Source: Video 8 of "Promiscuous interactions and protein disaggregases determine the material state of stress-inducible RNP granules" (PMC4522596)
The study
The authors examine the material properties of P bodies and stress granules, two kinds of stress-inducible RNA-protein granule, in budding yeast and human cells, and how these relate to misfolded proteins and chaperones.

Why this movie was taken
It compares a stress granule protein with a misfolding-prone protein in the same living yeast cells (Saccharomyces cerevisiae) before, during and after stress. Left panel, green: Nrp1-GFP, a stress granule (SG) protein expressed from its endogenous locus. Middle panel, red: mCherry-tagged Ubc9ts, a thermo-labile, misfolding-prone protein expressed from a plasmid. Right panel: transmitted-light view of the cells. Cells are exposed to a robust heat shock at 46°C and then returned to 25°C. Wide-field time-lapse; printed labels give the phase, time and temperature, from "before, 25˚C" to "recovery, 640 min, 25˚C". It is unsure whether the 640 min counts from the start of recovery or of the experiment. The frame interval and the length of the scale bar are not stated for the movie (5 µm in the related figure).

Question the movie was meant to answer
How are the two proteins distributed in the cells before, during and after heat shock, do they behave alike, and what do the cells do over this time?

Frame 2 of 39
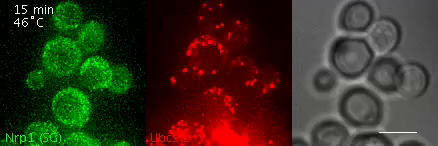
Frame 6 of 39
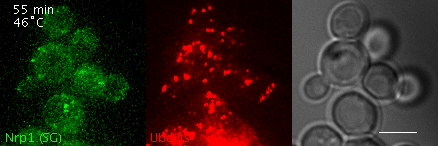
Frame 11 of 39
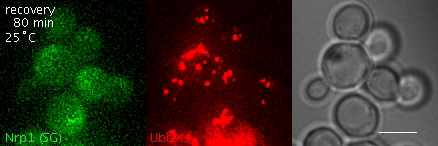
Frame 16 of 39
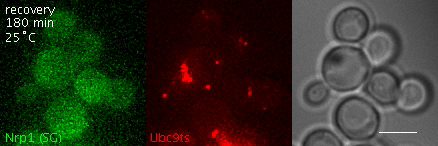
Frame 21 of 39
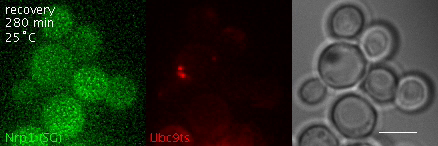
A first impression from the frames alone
Nrp1 is gathered with the Ubc9ts mass, then released before the mass is gone. Seen: between 40 and 80 min of recovery, small Nrp1 foci fade in most cells, but in this cell a compact, bright Nrp1 patch becomes prominent just as its Ubc9ts chain becomes one mass. At 100-140 min the Nrp1 patch fades while Ubc9ts is still aggregated. Inference: some stress granule material may not dissolve on its own. It may be carried into the misfolded-protein deposit and later extracted ahead of the misfolded protein, which would make the composite dismantle in order. Wide-field blur and focus shifts leave open that the two lie side by side.

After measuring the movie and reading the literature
Stress granule protein lingers on gathering aggregate in one cell
In one of six heat-shocked yeast cells, bright stress granule protein Nrp1 stays on clumps of misfolded protein while they are drawn into one mass, then fades slightly earlier than the misfolded protein.

What cannot be tested comes first: there is no inert protein, no depth, no molecular tracing, and red is clipped. So carriage into a deposit and extraction from it remain inference, and the gathered patch is seen in 1 of 6 cells of Video 8 and in 0 of 7 cells of Videos 7 and 9.

Yeast stress granules formed in severe heat lie on misfolded protein. In the lower cell, at 40-80 min of recovery, Nrp1 peaks at 2.4-3.5 times the cell median, with 0.96-1.00 of its bright pixels on Ubc9ts (0.78-1.00 in a second segmentation where area predicts about 0.25). Green matches the red of its own frame better than that of neighbouring frames at frames 9-11. It no longer does so clearly at frames 12-14, so co-movement is shown only for the first 40 min. Bleed-through does not explain it.

The story needs correcting. The patch does not first appear in recovery: equally bright Nrp1 foci lie on Ubc9ts at 35-65 min of heat, and the apparent gap, frame 8, is defocused. Relative to cytoplasm, Nrp1 excess is flat to 80 min. Nrp1 is retained, not newly collected.

Lingering is ordinary: at 60 min Nrp1 spots remain on Ubc9ts in 4 of 6 cells, and on luciferase in 4 of 4 cells of Video 7. Gathering is not. The upper cell speaks against a rule: its Nrp1 spots persist to 120 min but vanish as its Ubc9ts compacts.

The order of loss agrees with the paper. Nrp1 is half-lost before the misfolded protein in 5 of 6 cells (one tie, one unreliable) and 4 of 4 in Video 7; Pbp1 in 2 of 3. In the lower cell the lead is one 20-min frame, and clipped red could create some of it.

The source paper already states co-deposition and faster granule dissolution and shows chaperones on Nrp1. Its figures skip the intermediate times of this pair. A later HeLa study with the same Ubc9TS reports persistent granules carried to the aggresome and lost there, and a review proposes extraction as yeast aggregates merge. What is left is one yeast cell showing retained Nrp1 while its aggregates consolidate: a new case of a known kind. Thick cytoplasm may explain weak late enrichment, since two diffuse proteins correlate at about 0.5 before stress. Unsaturated stacks with an inert protein, and photoconverted Nrp1, would decide.

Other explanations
1. New Nrp1 recruitment to the mass in recovery: against, excess is flat from frame 7 to 11 apart from the defocused frame 8; exchange within the patch is untested. About 8%.
2. Side by side, or overlap only in projection: maximum projections of 8-14 slices, so not excluded; shared displacement over frames 9-11 argues against chance, frames 12-14 do not. The paper says the two 'do not seem to form mixed aggregates' despite proximity, particularly under mild stress. About 10%.
3. Thick cytoplasm pocket seen by any soluble protein: r about 0.5 at frame 1; probably explains the weak late enrichment (1.04-1.39x, frames 14-20), not a sharp 2.4-3.5x patch. No inert protein to test it. About 5%.
4. Bleed-through: against, the clipped neighbour has low green (mean 53-58 at frames 10-12, r -0.06 to 0.42) and the middle cell has none at its red spots at frames 13-14 (0.98, 0.89x). About 2%.

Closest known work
Nearest: PMC5470046 (opened, passages). In HeLa cells after heat stress, persisting G3BP2 granules containing Ubc9TS are carried to the aggresome and slowly disappear while Ubc9TS accumulates; the authors suggest mobile RNA-binding proteins leave first. Same idea, same misfolded protein; differs in organism, microtubule transport and autophagy. Left as new: a yeast example with Nrp1, in one cell.
PMC5331209 (opened, passages): review proposing that some proteins are extracted when yeast aggregates merge into inclusions, and that the role of stress granules in this is undetermined.
PMC8153170 (opened, passages): yeast Rpg1-3 granules after 46 C clear over about 4 h; no misfolded partner followed in the passages read.
PMC5367262 (opened, passages): review of the same route.
Cherkasov 2013 was not found and PMC4567705 is not open; neither was read.

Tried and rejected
Rotated-mask null: weak for a large one-sided mass (z 2.3-2.7). High-pass correlation alone: rejected as proof (0.47-0.52 in frame 1). Nrp1 arriving anew in recovery, and bleed-through: rejected. Late weak enrichment: not used. In a check my label mask cut into the upper cell, so its order is taken from a check (area x excess per pixel: Nrp1 persistently below half from frame 15, Ubc9ts from frame 17); the top cell is cut by the label in any case. The Nrp1 sum is over the red area, so it falls when red shrinks, which biases the order. Video 7 bottom-left keeps r about 0.6 to 260 min, perhaps a cytoplasm crescent. The field changes in Video 7 between heat and recovery, so no cell is followed through.

